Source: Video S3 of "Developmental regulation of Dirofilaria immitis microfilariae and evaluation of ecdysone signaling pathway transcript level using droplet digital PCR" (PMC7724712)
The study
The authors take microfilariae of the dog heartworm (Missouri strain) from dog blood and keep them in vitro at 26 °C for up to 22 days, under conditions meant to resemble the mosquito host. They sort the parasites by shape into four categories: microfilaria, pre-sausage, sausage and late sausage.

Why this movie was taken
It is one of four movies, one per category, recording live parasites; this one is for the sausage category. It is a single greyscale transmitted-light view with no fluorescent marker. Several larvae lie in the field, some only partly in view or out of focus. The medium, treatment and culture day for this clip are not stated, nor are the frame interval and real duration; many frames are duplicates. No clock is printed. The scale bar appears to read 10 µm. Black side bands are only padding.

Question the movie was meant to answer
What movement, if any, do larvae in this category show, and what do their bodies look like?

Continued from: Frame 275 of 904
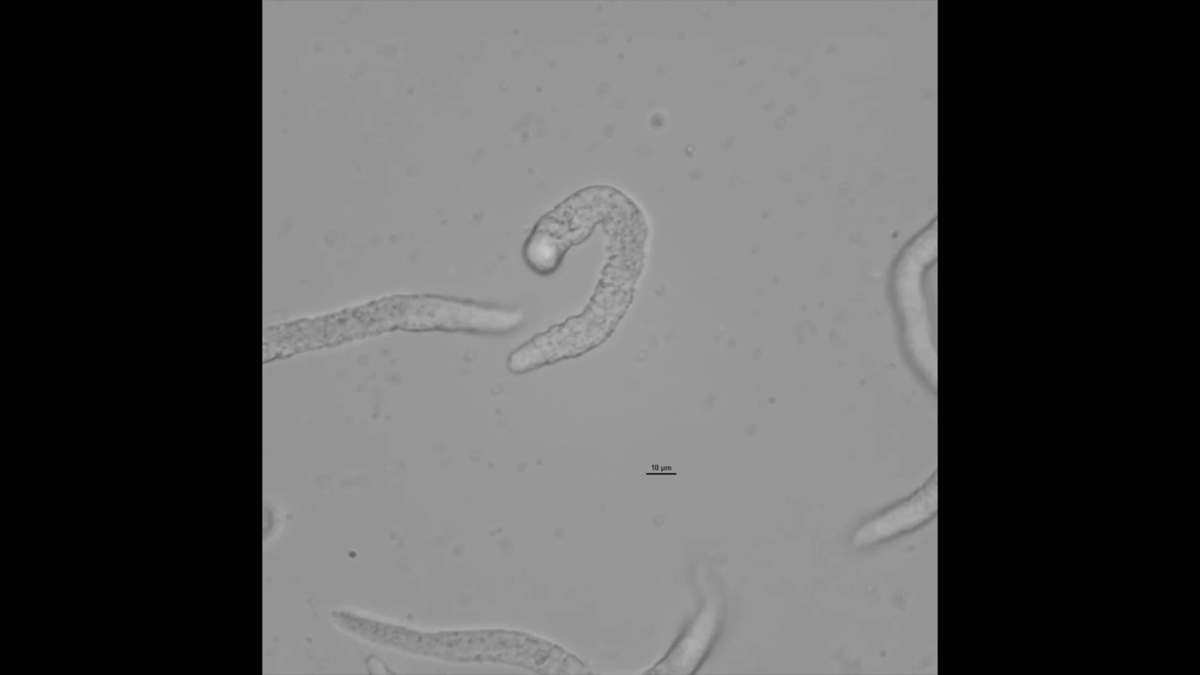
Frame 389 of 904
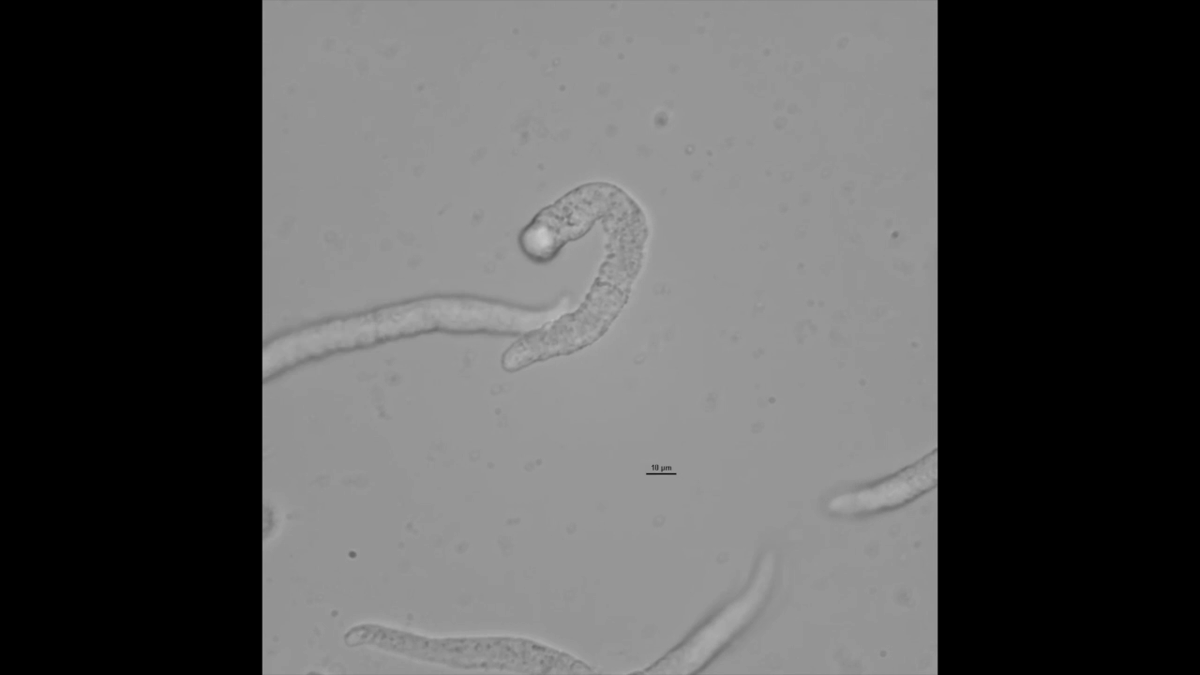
The slender neighbour reaches across the central sausage larva by bending through depth. Its tip first hooks finely, then dips until it overlaps the central larva's lower end, and finally swings up while most of its visible body leaves focus. Its crest and tip finish about 14 and 16 µm nearer the central larva. That could be modest net displacement, but straightening of the hidden part would also push this end forward, so crawling remains unproven. The tip narrows to a fine point that flexes on its own, but this does not show whether head or tail leads.

The central larva keeps its hook at about 40 µm even during this overlap. Its lower end swings about 8 µm just as the neighbour dips onto it and then mostly returns, which could be a nudge or weak muscle activity; the focus difference leaves true contact uncertain. Its restraint is therefore not explained by generally unfavourable conditions, since other larvae remain active: the far-side end hooks and re-extends by roughly 20 µm, and one lower limb repeatedly bends and straightens.

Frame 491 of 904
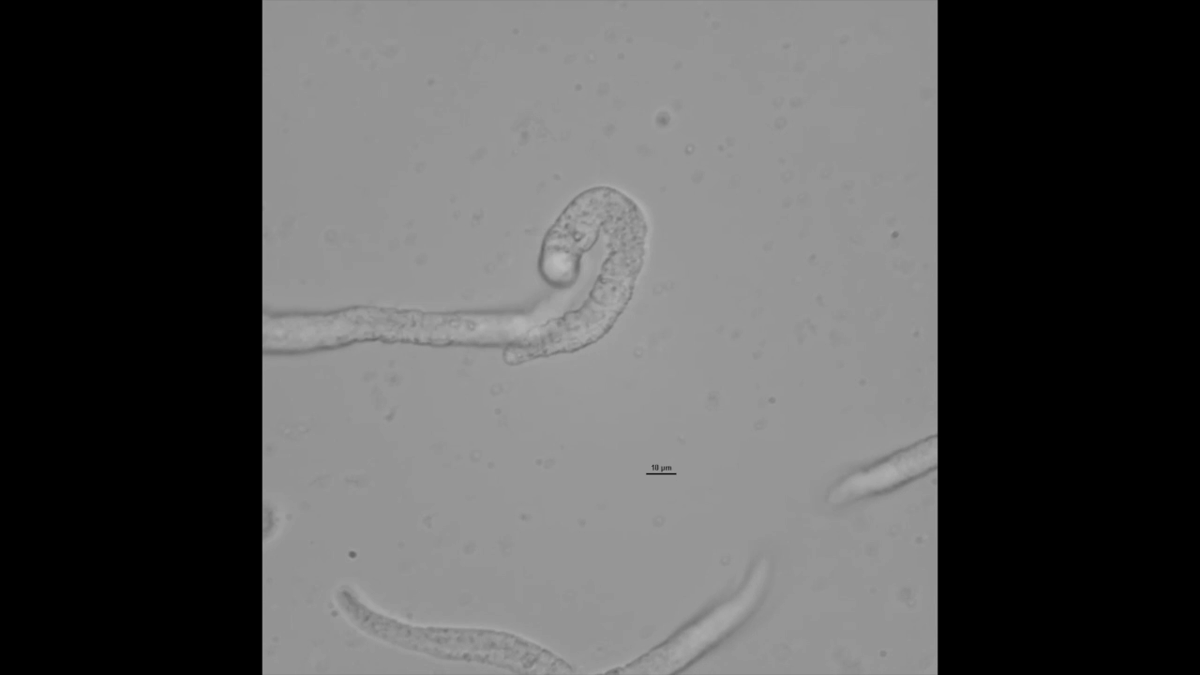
The central sausage larva breaks its long pause and tightens its hook, so it can still contract after staying quiet while others moved. It holds nearly the same curve until late in the interval, then its bright end folds inward about 10 µm in two quick steps while the other end moves in by about half as much, bringing the ends from roughly 42 to 35 µm apart. The inner side of the bend, already creased while the hook was open, fits cuticle compressed where muscle shortens.

The slender neighbour had been sweeping its out-of-focus tip through the hook beforehand, so touch may have triggered this. Earlier overlap drew no such response, however, and the larva has tightened without contact. A push seems less likely, because the hook closes around the neighbour rather than opening.

The neighbour's trunk meanwhile goes from arched to nearly straight, and thicker body reaches the central larva. Some advance is possible, but straightening beyond the view could do the same. The lower slender larva swings its tip about 20 µm, reverses, and swings again.

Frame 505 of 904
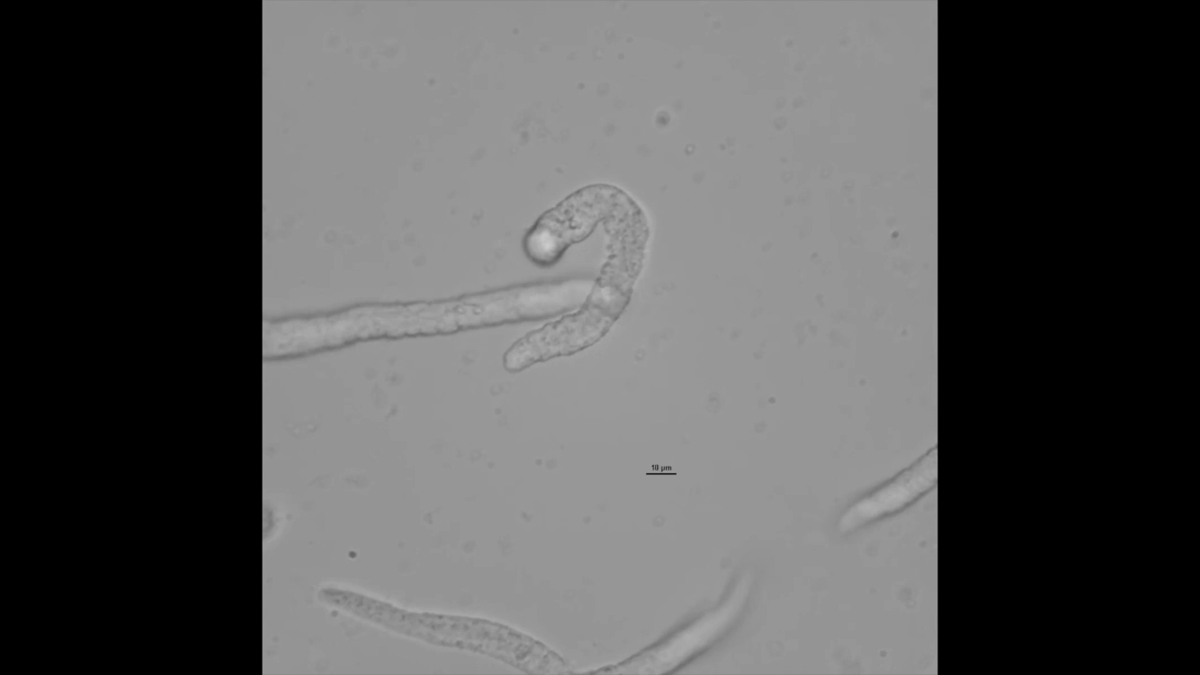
The central sausage larva relaxes its hook again, and its crowded neighbour then straightens across it. The central larva's bright end swings out about 9 µm, parting the ends from roughly 33 to 39 µm, and the inner crease opens. This early movement fits relaxation of inner-side muscle, helped by internal pressure and cuticle recoil. The neighbour's tip still lies within the hook, so a push could contribute. Yet the hook does not spring closed once the tip moves away, so a push alone is unlikely.

The neighbour first keeps a sharp kink beside the central larva's lower end, then quickly unbends until its end overlaps the central trunk. Granules inside its trunk shift only a few micrometres, so straightening explains most of this reach and crawling looks less likely here. The central larva keeps its new posture during the overlap, again showing no consistent response to closeness. The lower slender larva briefly curls its tip, then re-extends it.

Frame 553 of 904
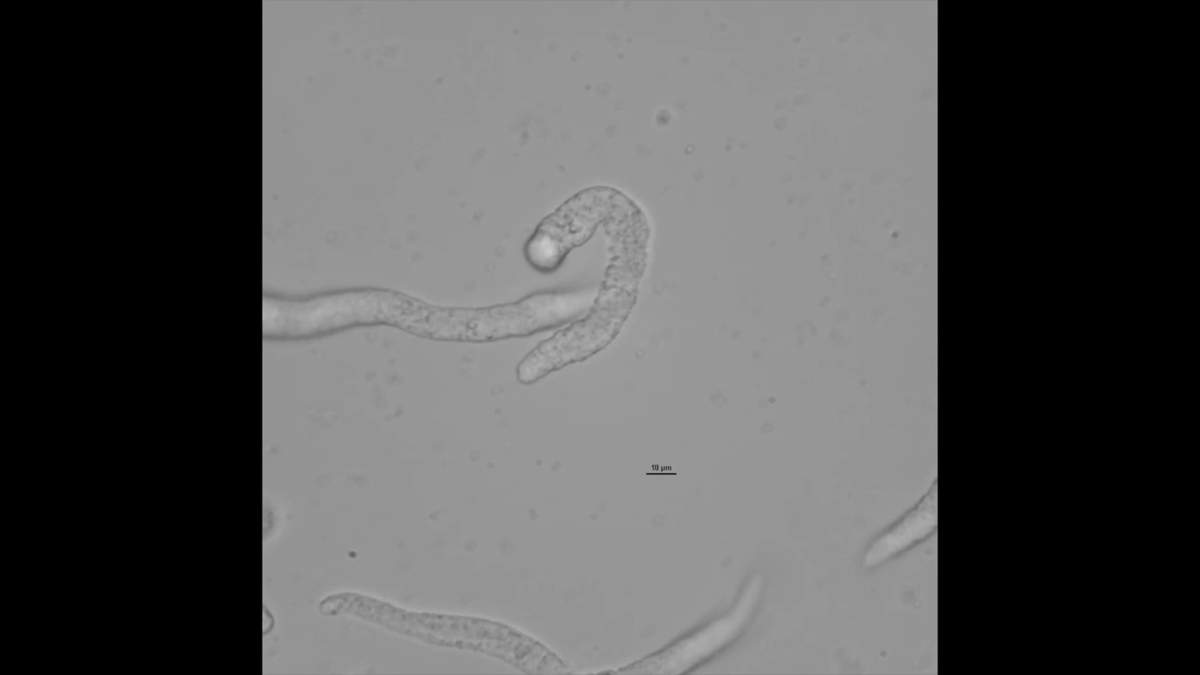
The slender neighbour switches from a nearly straight posture to opposed bends along its trunk, so it can activate muscle on different sides at different sites. A shallow wave deepens into an S, and its tip then emerges about 10 µm beyond the central larva. The trunk next folds sharply to about 115°, drawing the tip back, before reopening into another S. This reach-and-withdraw cycle points to bending rather than sustained crawling. The fine corrugations along its straight trunk smooth out as the bends form, probably because cuticle folds open where muscle tension eases or the surface stretches.

The central sausage larva keeps its hook, its ends about 41–43 µm apart. Its lower limb shifts roughly 6 µm, mostly during the neighbour's fold and release, so a push is plausible alongside weak muscle activity. Elsewhere, the lower slender larva lifts its tip about 18 µm, lowers it and hooks it, and the far-side end retreats about 15 µm.

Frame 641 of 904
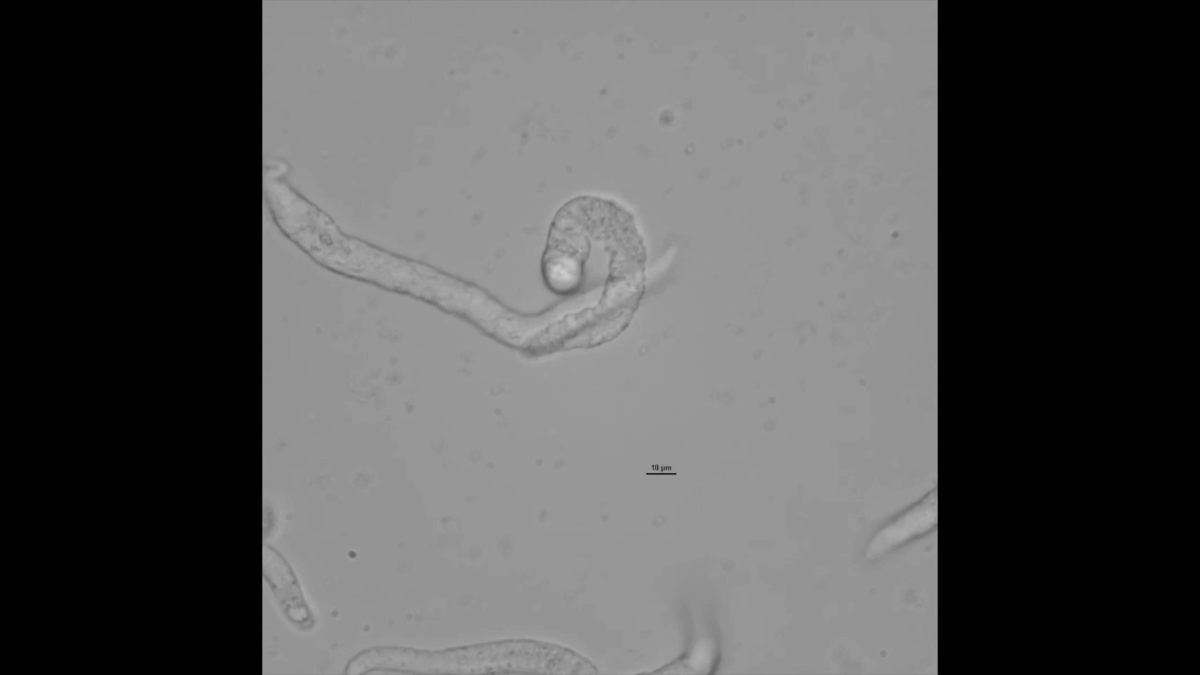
The neighbour lying across the central larva folds and straightens several times, and brings almost its whole body into view, about 165 µm along its curve and 13 µm wide, so it is not truly slender and probably belongs to the sausage stage too. An S tightens into a sharp fold within the hook, drawing the tip back; when the trunk straightens, the tip emerges roughly 20 µm beyond the central larva, before the front refolds. Rear body swings in and out of view with these folds. Yet between folds of similar shape the apex moves on by more than 20 µm, so some forward displacement is likely. The rear end carries a small curled stub, probably part of the tail, so the leading tip is probably the head.

The central sausage larva's lower limb is displaced about 7 µm outward while the deepest fold lies inside the hook, then returns, as expected from a push. Late on it curls abruptly, its ends going from about 42 to 28 µm apart. The neighbour presses near or against that limb and may trigger or nudge it, but the far end also swings about 10 µm inward, favouring active contraction. The lower larvae keep flexing, one limb folding upward out of focus, and another larva's end gradually extends into view.

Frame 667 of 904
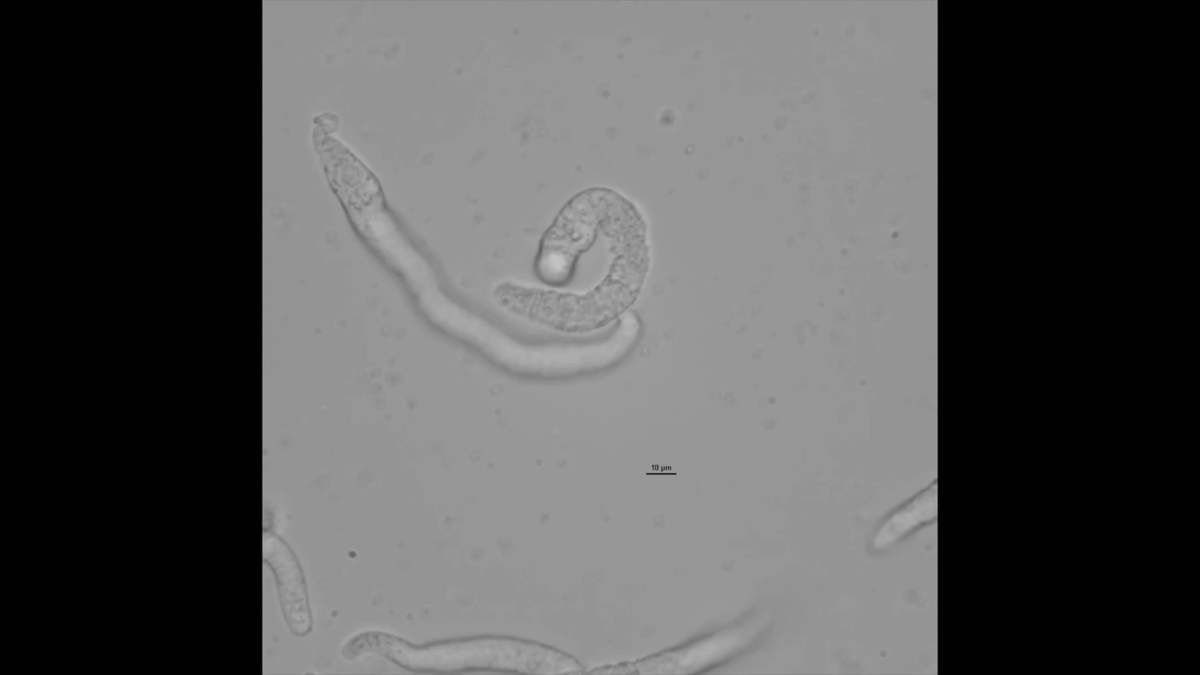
The neighbour disengages from the central sausage larva by bending and lifting rather than crawling away. Its sharp front fold opens until the trunk is nearly straight, pushing the rear end out of view. Late and abruptly, the whole body then bows into a broad arc and crosses to the outer side of the central larva's lower limb, mostly out of focus. The bodies therefore probably slid past each other at different depths. Its rear end comes in while its front tip ends up withdrawn about 25 µm, so both ends approach each other, as expected if muscle along one side shortens.

During the same late change the central larva's lower limb swings more than 20 µm inward, closing its ends from about 30 to 20 µm. That is opposite to the neighbour's sweep, which argues against a push; active contraction is likely, though recoil after release is possible. With that limb uncovered, its visible length is still about 110 µm, so the curling bends the body without measurably shortening it. The lower larvae continue to flex and extend in place.

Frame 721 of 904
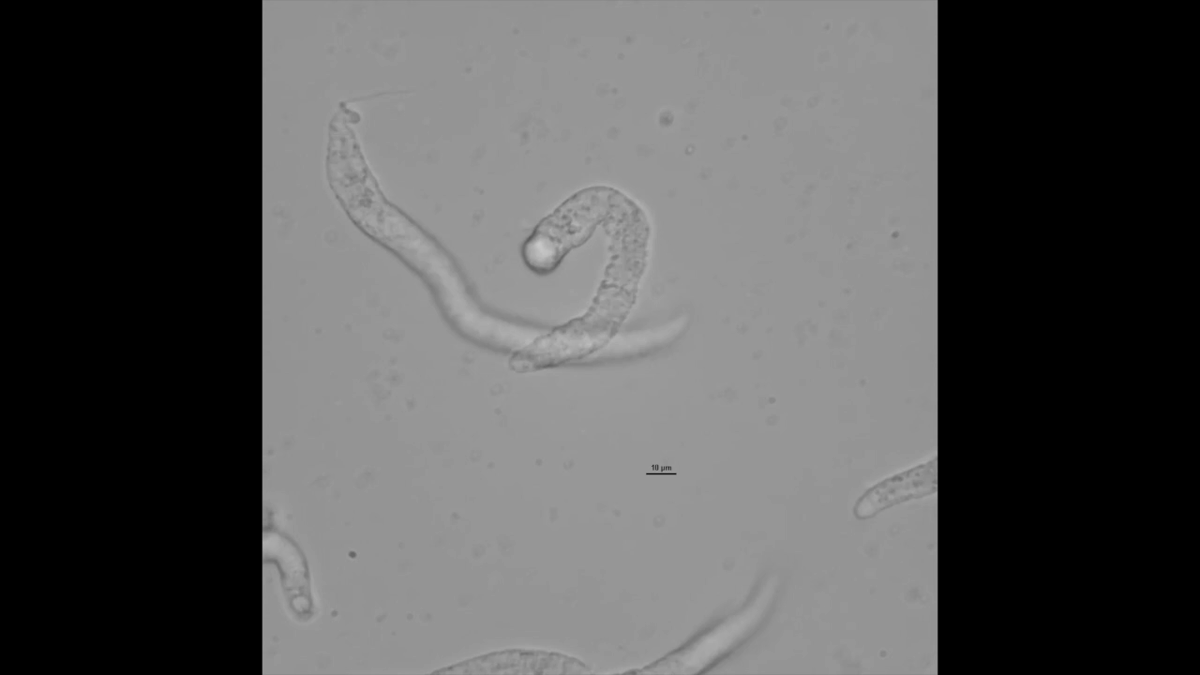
The central sausage larva relaxes its latest contraction and returns to its usual open hook, probably as inner-side muscle slackens and internal pressure and cuticle recoil open the curve. Its ends part quickly from about 20 to 37 µm, then stay near 35–40 µm. The lower limb does most of the moving, swinging outward across the neighbour, which had lain on its outer side and so could hardly have pushed it open.

The neighbour unhooks its front, holds an open S, then abruptly bows into a U, its ends going from about 131 to 94 µm apart before springing back to about 134 µm. Its front sweeps about 24 µm across the central larva's limb and back, yet that limb barely shifts, so the bodies probably lie at different depths. Again this is bending without clear crawling.

A filament about 25 µm long now shows beside the curled stub at the neighbour's rear. It could be the true tail spike, or loosened cuticle.

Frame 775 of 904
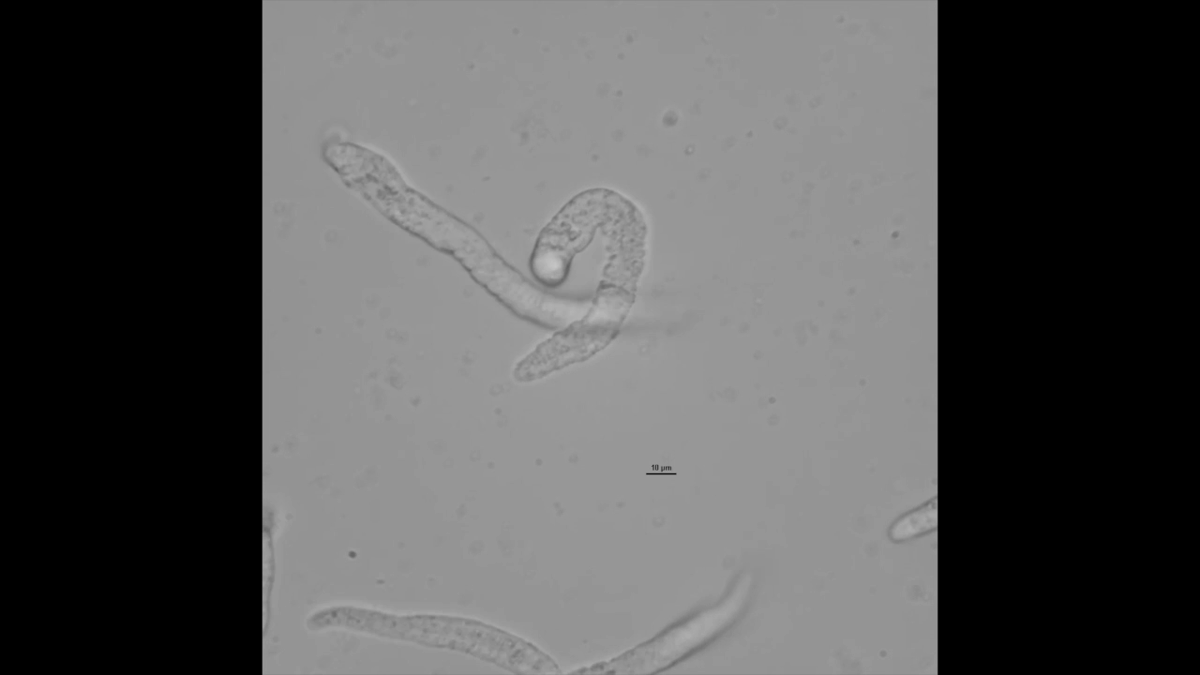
The neighbour runs another bend cycle by using muscle at separate sites. An S first sharpens, then the front straightens and sweeps beneath or across the central larva's lower limb, carrying the tip about 40 µm. The front quickly swings back into a second S, and the trunk finally straightens. The tip returns close to where it began while the rear shifts about 14 µm, so bending explains this better than crawling. The rear filament travels with the tail before both tilt out of focus, so it is probably attached rather than debris; spike or loosened cuticle remains open.

The central sausage larva briefly tightens, its ends closing from about 37 to 29 µm and reopening to 37 µm. Both ends move inward while a gap still separates its bright end from the neighbour, favouring active contraction, although the lower limb could have been nudged. Then, as the neighbour's second S loops through the hook, its lower end is carried outward about 14 µm and its bright end about 8 µm the same way without closing, which looks more like a push.

A lower larva extends its tapered end into view, withdraws it and extends it again, so vigorous flexing persists in several larvae.

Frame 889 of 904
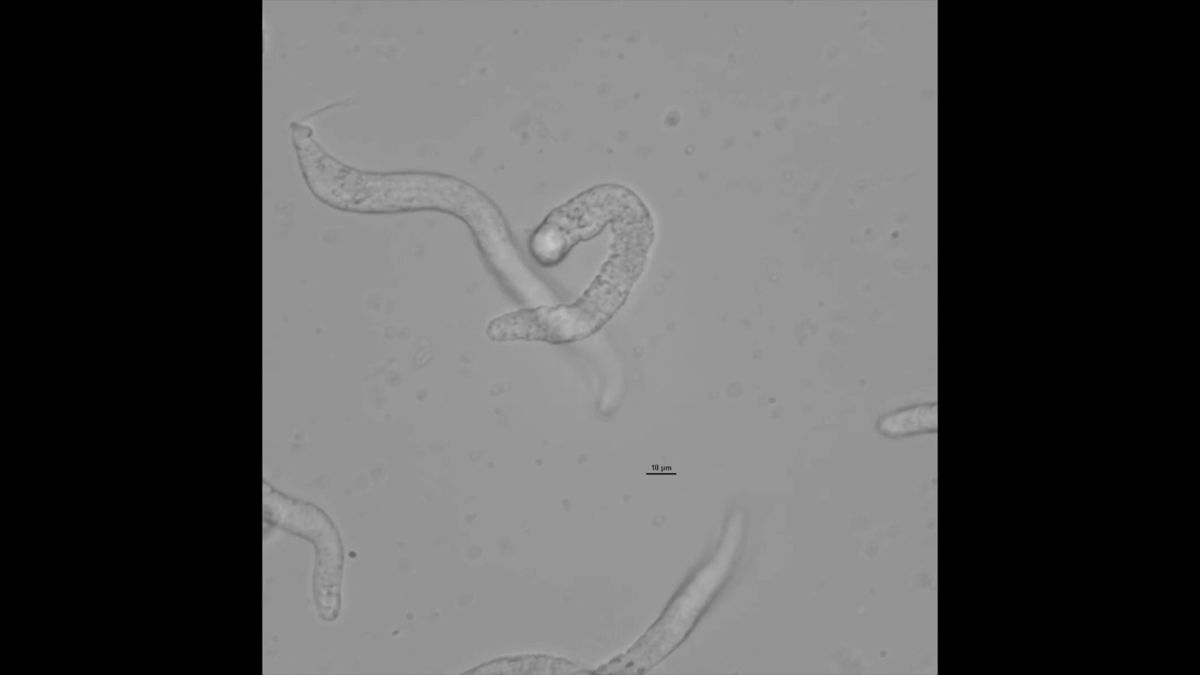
The neighbour cycles between a deep fold and an extended S, again keeping much the same place. Its body first bends into a V, straightens, forms an S, folds sharply again, and reopens into an S with its front tip hooked. During the second fold the tail swings more than 30 µm inward, then returns, so muscle probably shortens on opposite sides in turn. The tail finishes about 10 µm from its starting place, too little against these swings to establish crawling. The filament keeps its base at the tail throughout, strengthening the case that it is attached; a tail spike is now more likely than debris.

As the S forms across it, the central sausage larva's lower limb swings about 18 µm inward over several steps while its bright end shifts about 8 µm away, so the hook turns without closing, as if nudged. It then tightens, its ends going from about 39 to 29 µm as the bright end moves about 8 µm inward with a gap to the neighbour, and reopens: an active contraction seems likely.

The lower larvae still hook and extend, and a larva from beside them bends into view, so vigorous movement persists near the clip's end.

